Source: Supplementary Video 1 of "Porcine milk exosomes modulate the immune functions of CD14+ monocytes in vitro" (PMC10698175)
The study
The authors purify exosomes from sows' skimmed milk by differential ultracentrifugation and size exclusion chromatography, remove lipopolysaccharide (LPS), and test in vitro whether pig blood monocytes take them up and whether they alter monocyte immune functions.

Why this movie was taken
It is part of the quality check of the preparation, before any cells were treated. It shows LPS-depleted milk exosomes diluted 1:50 in double-filtered PBS, viewed in a NanoSight Nanoparticle Tracking Analysis (NTA) instrument. There are no cells and no fluorescent label is mentioned; NTA images the light scattered by particles in suspension, here in greyscale in a single panel, and tracks their motion. The sample was at 22 °C with a syringe pump at 30 arbitrary units, so particles may be carried by flow as well as by Brownian motion. Five 60 s videos were recorded per sample; whether this file is one complete recording at real speed is not stated. No scale bar or clock is given.

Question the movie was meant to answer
What particles are present in the purified preparation, and what are their size distribution and concentration?

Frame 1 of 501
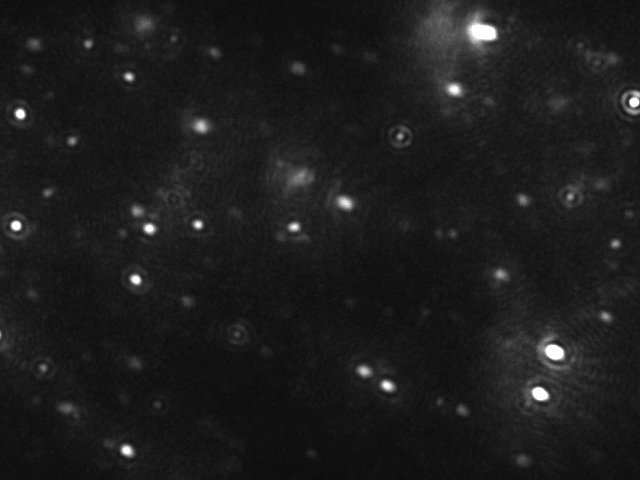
Milk exosomes are lipid-bilayer vesicles, typically about 30-150 nm across, that mammary epithelial cells and other cells in milk release when multivesicular bodies fuse with the plasma membrane. They carry proteins and small RNAs, and in the sow they may pass signals to the piglet's gut and immune cells. Here they have been isolated from milk, stripped of LPS and suspended in buffer, so nothing is alive or metabolising. Water molecules jostle each particle, and smaller ones diffuse faster. Tracking that motion, after allowing for pump flow, gives hydrodynamic size, and counting gives concentration.

At this moment the particles are mostly dispersed, with dozens of separate scatterers and no large clumped mass. Their scattering varies widely, from barely detectable to a few saturating particles. Because scattering rises very steeply with size (roughly the sixth power for small particles), the suspension is probably heterogeneous, although depth and position in the laser beam also matter; ringed particles lie out of focus. The strongest scatterers could be larger vesicles, aggregates or leftover casein micelles, which overlap exosomes in size. Close pairs may simply overlap in projection. Scattering alone cannot identify a particle as an exosome, and a single frame cannot yet show its mobility.

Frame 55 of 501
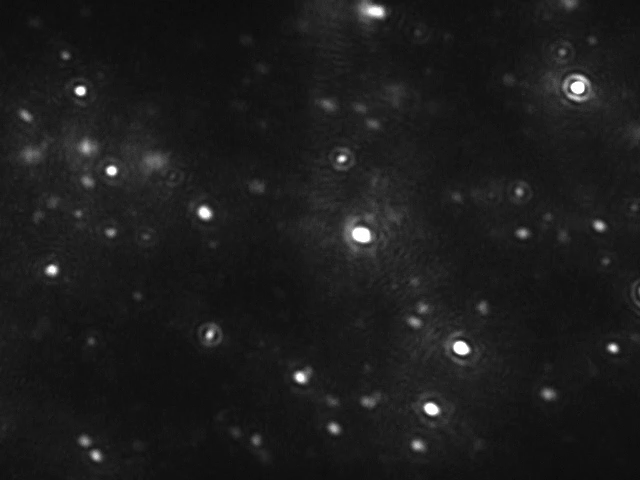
The vesicle suspension is being carried along by flow, probably from the syringe pump, while each particle also jitters under collisions from water molecules. Trackable particles share a net drift toward one side, but not at one speed: several sharp, strong scatterers have gone roughly two to four times as far as a few ringed, out-of-focus ones. Those ringed particles probably lie at another depth, in a slower layer of laminar flow. Departures from the shared drift carry the size information. Fainter particles jitter only slightly more than strong ones, by about a quarter in mean-square terms, so strong scatterers are on average not much larger than the rest.

Scattering also changes within a single particle: one right of centre goes from dim and blurred to saturated as it travels. It has probably moved in depth toward the focus or a brighter part of the laser sheet, rather than grown, so brightness is a poor guide to size here. A neighbouring pair nearly touches, then separates again, which argues against a stable aggregate. The particles otherwise stay dispersed, with no visible clumping.

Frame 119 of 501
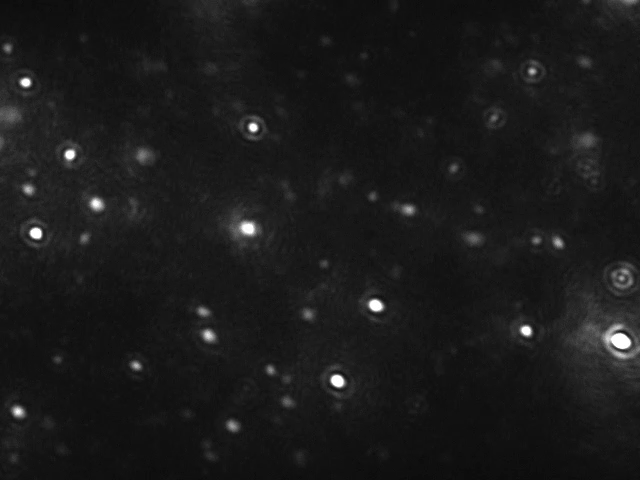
Flow and thermal motion can now be partly separated. The particles still share the downstream drift, but across it they diverge: one strong scatterer wanders to one side while a ringed particle shifts almost as far to the other. Uniform flow cannot do that; collisions with water probably can, although local flow may contribute. This spread is what NTA converts into size.

Two ringed particles keep pace with sharp ones, yet ringed particles as a group still travel only about two-thirds as far as smooth ones. Rings therefore probably mark slower depths on average, while thermal wandering blurs the link for any one particle. The many-ringed particle near the upstream edge barely advances and may lie in especially slow flow, perhaps close to a wall.

The saturated central particle dims to a diffuse spot, then recovers, so it was not breaking up; it probably moved through focus or the beam, or tumbled if irregular. A faint companion approaches a brighter particle and separates again, arguing against a bound pair. Another very strong scatterer enters upstream, probably a rare large vesicle or aggregate. I see no clumping.

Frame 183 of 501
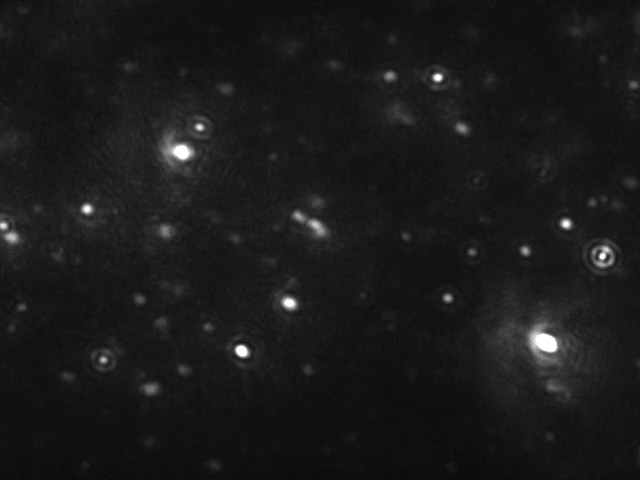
The suspension is still drifting and diffusing, and its particles meet and part rather than stick. A faint pair in the downstream half merges into one spot, resolves, merges again and ends up well separated, and a ringed particle nearly touches a saturated one before the gap widens. Near the centre, several dim particles now line up as an elongated cluster; they came together only recently, so projection overlap is likelier than aggregation, but this frame cannot decide.

The former saturated central particle fades to a diffuse spot while another, initially dim, becomes saturated just above it. Probably they are crossing the beam or focus in opposite senses, not changing in size.

The many-ringed particle advances only about a quarter as far as its strongly scattering neighbour, which supports a slower layer near a wall. That neighbour, probably a large vesicle or aggregate, drifts almost with the others, and its glare may hide small vesicles and lower their count.

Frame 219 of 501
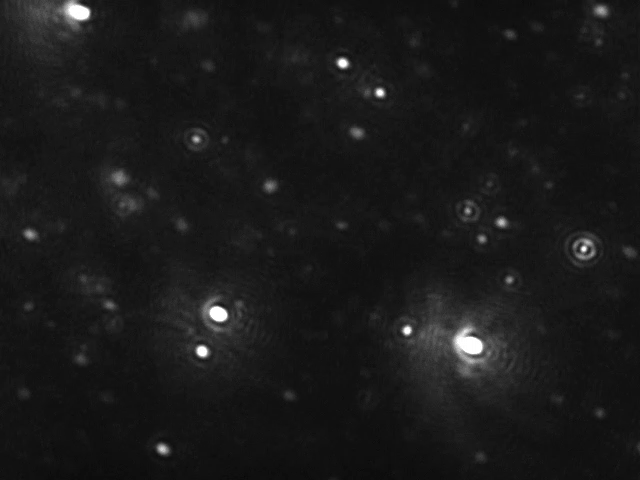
The suspension shows no clear sticking, and its particles keep spreading by diffusion on top of the flow. The strongest scatterer travels downstream on a nearly straight path, while two weaker particles near it end up displaced sideways by far more. That is poor evidence of size: one of the two jitters very little from frame to frame, and over the hundred frames the strong scatterer has been trackable it has jittered almost as much as a typical particle. It is therefore probably not many times larger than the rest, and its brightness may owe as much to its place in the laser beam.

The elongated central cluster changes shape, resolves into two spots, merges, briefly doubles again and ends as a single spot. Its repeated parting favours projection overlap over aggregation, but the missing members may have faded from view or still overlap. A strong and a ringed scatterer near one side of the field almost touch, then part.

A ringed particle in the downstream half hardly advances, so slower flow at its depth or chance diffusion against the drift must be holding it back. A saturated particle beside it fades to a diffuse spot while two others brighten, again probably from movement through the beam or focus. Another very strong scatterer enters from the side, so large vesicles, aggregates or casein remnants are recurrent minor components.

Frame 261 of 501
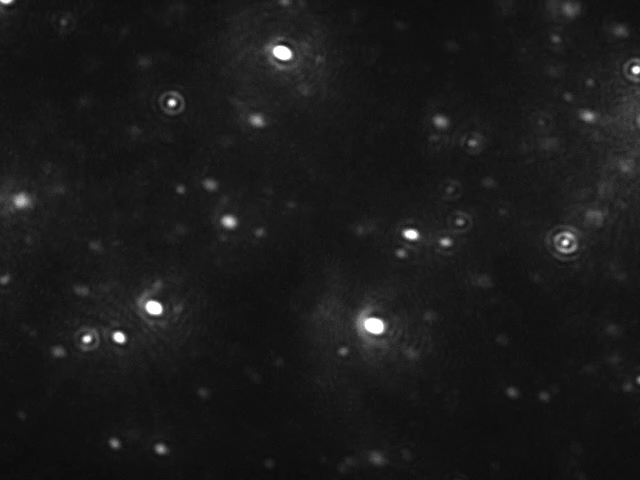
The vesicle suspension is sheared by the flow as well as jittered by heat, so its particles overtake one another without being captured. Near the centre, a particle that brightens to saturation passes a ringed one that hardly advances, and the two separate cleanly, probably because they lie at different depths.

Most trackable ringed particles now drift clearly more slowly than the sharp or smoothly blurred ones, at roughly 60% of their speed on average; a smoothly blurred particle travels about as far as the strongest scatterer. This strengthens the average link: rings probably mark one side of focus, where flow is slower, though not reliably for every particle.

A faint companion of the overtaking particle merges with its image, then reappears on changing sides. The varying gap argues against a rigid aggregate, but they stay close, so shared drift or a loose tether remains possible.

A strong scatterer midway along the flow dims partly, then brightens again with a halo, probably from moving through the beam or focus.

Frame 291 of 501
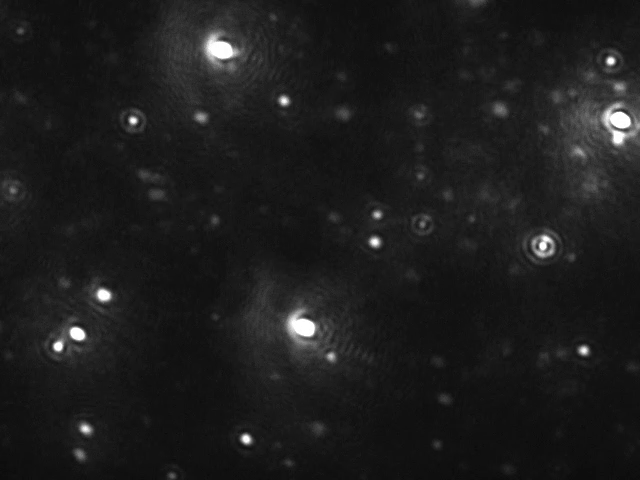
The vesicles still drift and diffuse without visible general sticking, and meetings mostly end in separation. Beside the strong scatterer in the downstream half, a ringed particle closes in until their images touch, slides round its downstream side and opens a small gap again. A fainter pair below narrows to a dumbbell and resolves again, so both look like projection overlap rather than aggregation.

The overtaking central particle seems to lose its faint companion as the gap widens, which argues against the tether I left open. It also nearly touches another particle before the two part.

The exception is upstream: a newly arrived, very strong scatterer carries a smaller spot that stays against it at nearly constant spacing. They could be a true doublet, but the contact is too brief to exclude overlap.

The two strongest established scatterers drift about 1.5-3 times as far as most trackable ringed particles, again supporting depth-dependent flow. A moderate scatterer between them abruptly fades to a diffuse spot, probably leaving focus or the beam's brightest part.

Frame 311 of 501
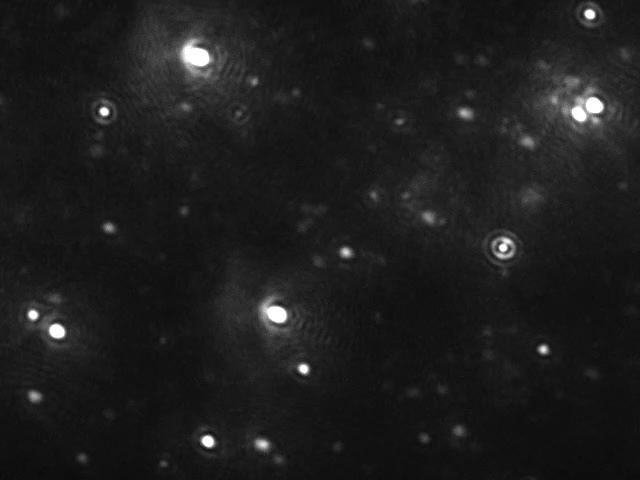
The vesicles keep drifting and diffusing, and the close pairs mostly loosen. The suspected upstream doublet merges, swings round and, with both members now saturated, shows a clear gap. Its changing spacing argues against a rigid aggregate. If the field is about 100 µm wide, as is usual for this type of instrument, the spots are also micrometres apart, too far for two exosomes in contact. I therefore withdraw the doublet reading, though a loose tether remains possible.

Beside the strong downstream scatterer, a companion likewise moves around it while the gap widens. The central strong scatterer's faint neighbour brightens to saturation as it moves away, while another downstream particle dims, probably from crossing the beam or focus in opposite senses.

The conspicuous many-ringed particle drifts about 1.5 times as far as the strongest scatterers, and another ringed particle goes sideways twice as far as downstream. Over so short an interval thermal displacement is nearly half as large as the drift, so single paths like these say little about flow. The other ringed particles together still travel less than half as far as smooth ones, so the link between rings and slower depths stands as an average.

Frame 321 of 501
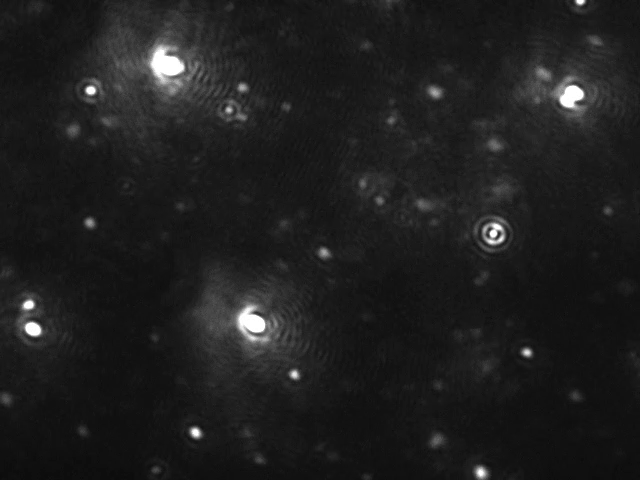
The suspended particles are being moved by flow and by heat, and over this short interval heat matters about as much. Three ringed particles at distant points go only about a third to a half as far downstream as the two strongest scatterers, and all step to the same side across the drift, while those two shift slightly the other way. The lag fits slower flow at the ringed particles' depth. The shared sideways step is no larger than diffusion alone would give in so few frames, and distant particles do not otherwise jitter together, so chance is a likelier explanation than a layer flowing in another direction. A smoothly blurred particle steps sideways as well.

The upstream pair closes its gap, merges into one spot and emerges as two lobes at a new angle. That still argues against a rigid doublet, but their long companionship leaves a loose tether open. Downstream, the strong scatterer swings past its slower companion without capturing it. A moderate scatterer below the central one dims abruptly, probably leaving focus or the beam.

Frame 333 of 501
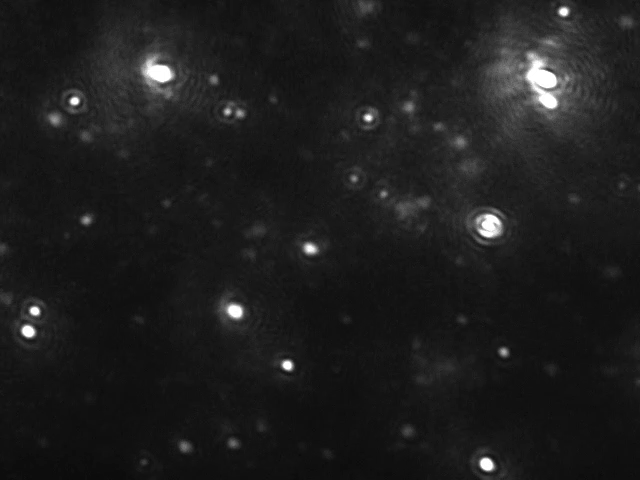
The suspended particles keep drifting, and over this very short interval thermal motion scrambles individual paths. Two ringed particles outpace one of the strongest scatterers in the downstream half, while the many-ringed one barely advances, and they step to opposite sides. Diffusion alone can produce such differences in a dozen frames, so they neither prove nor disprove a slow layer; ringed particles as a group again travel less than half as far as smooth ones.

The upstream pair drifts farther than most particles, swinging round as its members gap, nearly merge and part again. Shared drift or a loose tether remains possible; a rigid doublet does not fit. The pair at the downstream edge also merges, passes through a side-by-side stage and resolves, which favours projection overlap.

A central ringed particle and a moderate one below it dim and recover while moving little. Such rapid reversals suggest tumbling irregular particles or interference of laser light as well as depth changes, so I probably credited focus too readily. The many-ringed particle's lopsided, changing centre could likewise be tumbling or an overlapping neighbour.

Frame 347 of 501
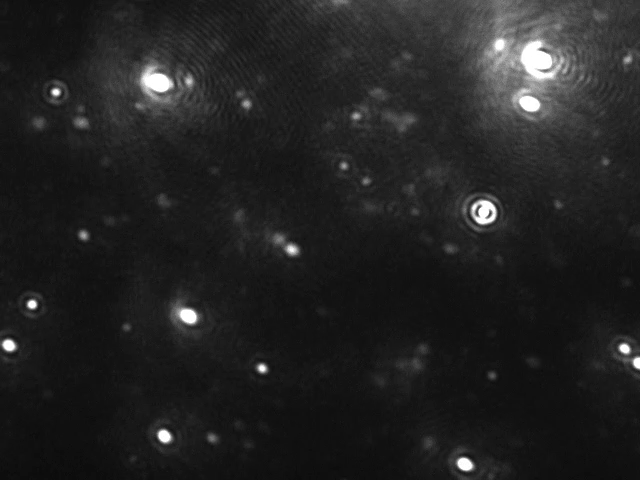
The suspended particles keep drifting and diffusing, but close pairs are opening rather than tightening, which supports a dispersed preparation. The upstream pair, both members saturated, moves apart quickly and then holds roughly twice its earlier spacing. That further weakens the tether I left open, though the plateau stops short of excluding one. At the downstream edge the strong scatterer also leaves its ringed companion, which barely advances, and their gap doubles.

The two strongest established scatterers in the downstream half do not move alike: the lower one goes far downstream, mostly late in the interval, while the upper one hardly advances. Strong scatterers diffuse here too. The lower one has jittered nearly as much as a typical particle and the upper one about half as much, so chance can account for most of this gap over so few frames, and unequal flow is not needed.

A central ringed particle fades abruptly and only partly recovers with little displacement, again suggesting tumbling or interference. The particle left of centre gains a faint neighbour, too briefly to call binding, and a new close pair enters upstream.

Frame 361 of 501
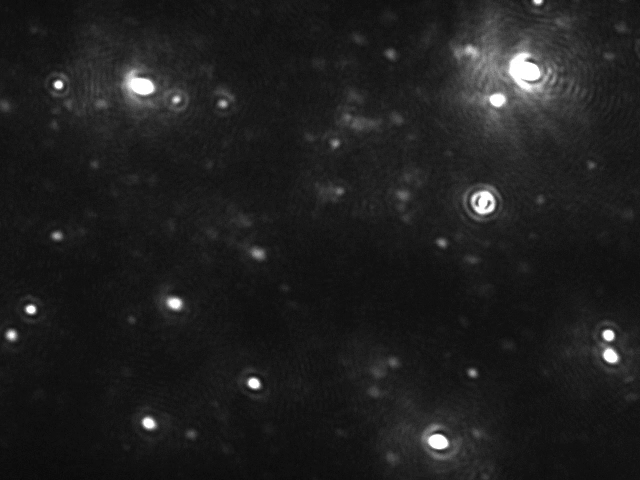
The vesicle suspension is still flowing in layers, with thermal wandering on top. Four smoothly blurred particles advance about twice as far as three strong scatterers in the downstream half, whereas the many-ringed particle and three ringed ones near the downstream edge make almost no net progress. The two blur types probably lie on opposite sides of focus, in fast and slow layers. It remains only a tendency, because other ringed particles still drift.

The three strong scatterers now advance almost equally, as expected if the last interval's difference was mainly thermal.

The neighbour left of centre drifts away and fades, which argues against binding. The pair entering upstream tightens, stretches to about twice that spacing and contracts while turning, so it is not a rigid doublet. The older pair swings round at nearly constant spacing, leaving a loose tether unproven but possible.

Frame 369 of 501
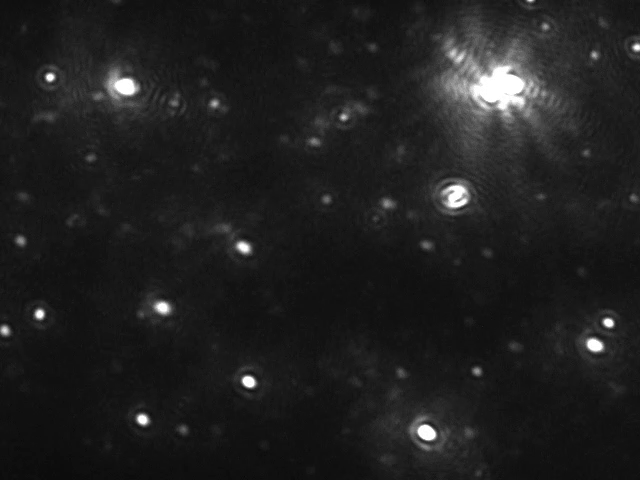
The suspended vesicles show their closest encounter so far, but contact is unproven. The strongest scatterer upstream and its weaker neighbour converge until their images merge, and late on the neighbour's side swells into a second saturated lobe with radiating fringes. Sticking alone would not readily explain such a surge. The neighbour probably crossed a brighter part of the beam or turned, and the fringes fit interference of laser light. The glare would hide any small vesicles there. The recently entered pair nearly closes, then reopens wider while turning, again not a rigid doublet.

The many-ringed particle now advances steadily, roughly twice as far as several strong scatterers. A few frames of thermal motion can do that: since it settled into view near the upstream edge it has still gone only about half as far as the average particle drifts, so slower flow at its depth remains likely. Its centre keeps changing shape, consistent with tumbling. One small ringed particle moves against the drift, probably by thermal motion. Two moderate scatterers dim and recover almost in place, more likely tumbling or interference than a change in size.

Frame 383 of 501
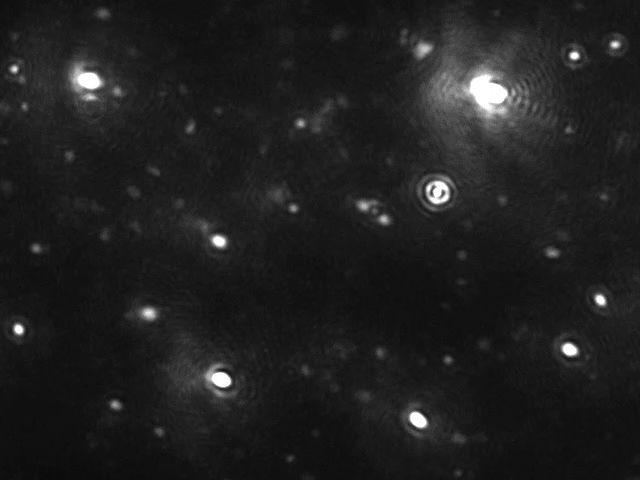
The preparation still behaves as dispersed particles in flow, and its clearest encounters end in passing or separation. Near the many-ringed particle, a faint smooth one catches up with a ringed neighbour, merges with its image and emerges downstream, while the ringed one makes almost no net downstream progress and another smooth particle closes in behind. This fits particles at different depths passing in projection. The recently entered upstream pair more than doubles its gap as its smaller-looking member moves mainly across the drift, making a tether unlikely.

The strongest upstream scatterers remain the exception: their images stay joined, but one lobe juts out, narrows to a spur and draws back. That does not look like a simple rigid doublet; binding remains unproven, since saturation hides any gap. The many-ringed particle's lopsided centre resolves into a spot within a ring, and it now drifts less than several strong scatterers, reversing their earlier order. One moderate particle dims and recovers within a few frames, probably by tumbling or interference.

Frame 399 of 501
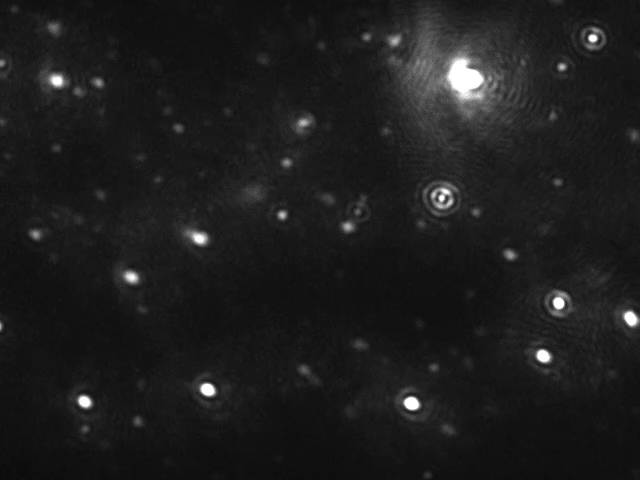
The suspended particles keep drifting under combined flow and diffusion, and their drift differs even among out-of-focus particles. The many-ringed particle slips downstream, then returns slightly past its start, while a ringed particle near the upstream edge travels farther downstream than any other strong scatterer, so rings predict slower drift only on average, not for each particle. The many-ringed particle's rings gradually become finer and more distinct as its centre dims, which suggests it is moving in depth and weakens my tumbling explanation.

The central close pair merges, shifts and leaves one spot beside a faint ringed particle, which favours overlap over binding. The joined upstream scatterers travel together as their lobes nearly round off, then protrude at a new angle. They may be bound, but if the field is about 100 µm wide, lobe centres micrometres apart would require far larger objects than two touching exosomes.

A small downstream particle becomes saturated, probably by entering brighter illumination, and another strong scatterer enters upstream.

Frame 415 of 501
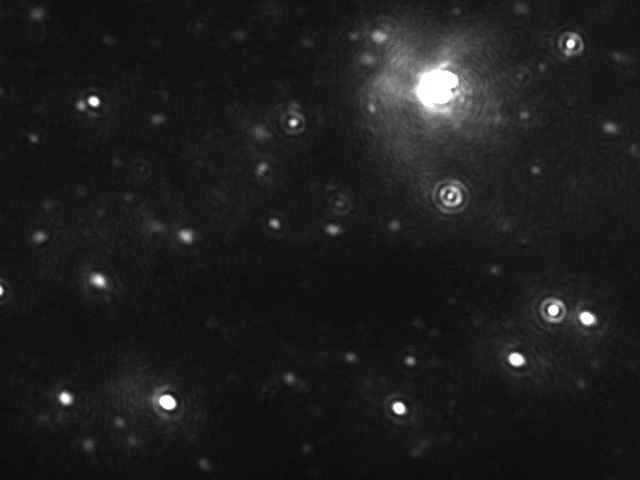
The milk particles keep flowing and diffusing, and their images come apart more than they join. An elongated, saturated scatterer in the downstream half proves to be two: it resolves into dimmer spots that drift well apart, favouring overlap over a bound aggregate. A strong smooth particle upstream does halve its distance to a ringed neighbour, but only because that neighbour makes almost no net progress.

This ringed particle and the many-ringed one both slip downstream, then turn back at about the same time, the latter ending upstream of its start. Independent Brownian kicks explain this well enough: over so few frames they displace a particle about as far as slow flow carries it, and distant particles do not otherwise move together. A third ringed particle nearby drifts steadily, so a general flow reversal is excluded.

Near the downstream edge, a saturated scatterer fades from view as a faint neighbour becomes saturated, probably from crossing focus or the beam. The joined upstream scatterers swell abruptly only at the end, far too fast for growth, again suggesting brighter illumination or reorientation.

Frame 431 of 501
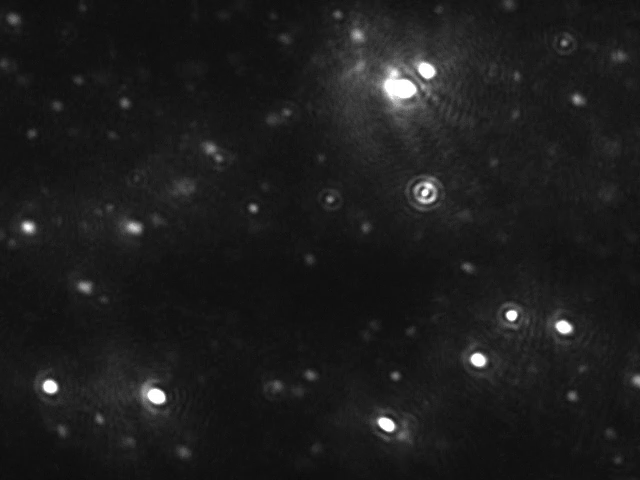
The preparation's most persistent close encounter now comes apart, so the milk particles still behave as dispersed. The joined upstream scatterers resolve into two saturated bodies with a clear gap, chiefly because the larger-looking one drifts farther. This corrects my suggestion that they might be bound, although their spacing then changes little, so a loose tether remains possible. The larger body is still elongated and may itself be compound.

In the upstream half, a ringed particle moves almost twice as far as its sharp neighbour, widening their gap, whereas the one near the upstream edge barely advances while it flickers. Ringed particles together still lag smooth ones, so rings describe the average depth and speed, not each particle. The many-ringed particle resumes its downstream drift, as expected if its reversal was thermal; its centre becomes a bar, then a spot again, consistent with tumbling or brief overlap.

In the downstream half, one neighbour brightens as another fades, probably from movement through the beam or focus, which could break tracks and affect the count.

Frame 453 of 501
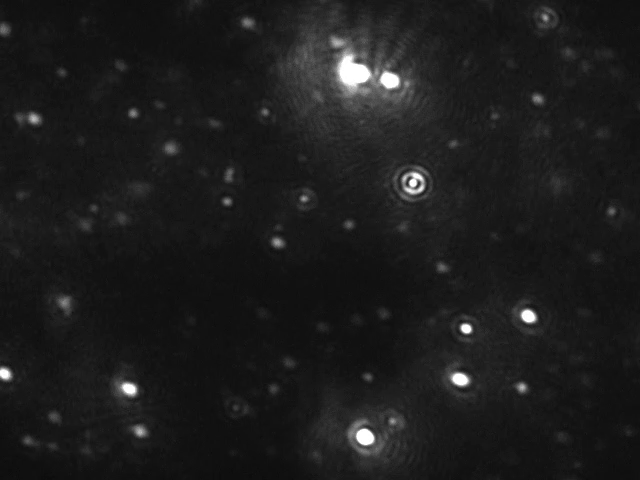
The milk particles stay dispersed, although the long-lived upstream pair still travels together. Its two saturated bodies keep a gap while their axis turns by roughly 45 degrees and their spacing varies by about a quarter, with no trend. That fits shared flow or a loose tether and cannot separate them. The larger body shrinks to about its partner's apparent size, then swells with a side lobe, probably from changing illumination, reorientation or overlapping scatterers rather than growth.

Elsewhere, encounters end in separation. In the downstream half, a smooth particle merges with a ringed one and is carried well clear, while the ringed one ends slightly upstream of its start. The dim patch beside a strong scatterer resolves into a separate ringed particle. Another ringed scatterer moves over twice as far downstream as its neighbour and draws level, whereas the many-ringed one lags. Ringed particles are on average only slightly slower than smooth ones this time, so the depth effect is easily hidden by thermal motion over short tracks. Another particle's rings brighten strongly and fade within a few frames, so a fixed detection threshold could break its track.

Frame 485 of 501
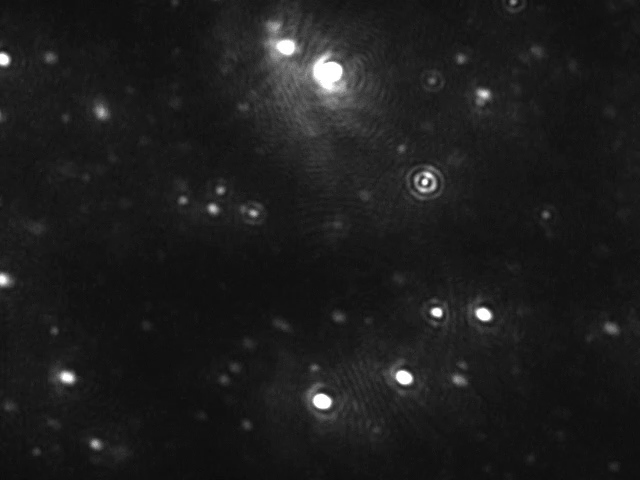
The milk particles keep drifting and diffusing without visible capture. The long-lived upstream pair opens its gap by more than half, then gives back part of it as its leading member steps across the drift. Their frame-to-frame jitters are also nearly independent. That rules out a rigid doublet and makes shared flow much likelier than a tether, though a long, slack one is not excluded. The pair's apparent size ranking also reverses, so my "larger body" was probably a matter of illumination, orientation or overlap.

Downstream, a strong scatterer approaches a slower ringed neighbour, then passes it and more than doubles their closest spacing. Near the centre, a faint particle leaves one neighbour, crosses a gap and ends close to or overlapping a ringed one. Several particles now form a loose group there, but chance convergence can explain it. The many-ringed particle again ends upstream of its start while others advance. Its mean drift is slow, so ordinary thermal motion is enough to offset it over this interval, and a short track remains weak evidence of size.

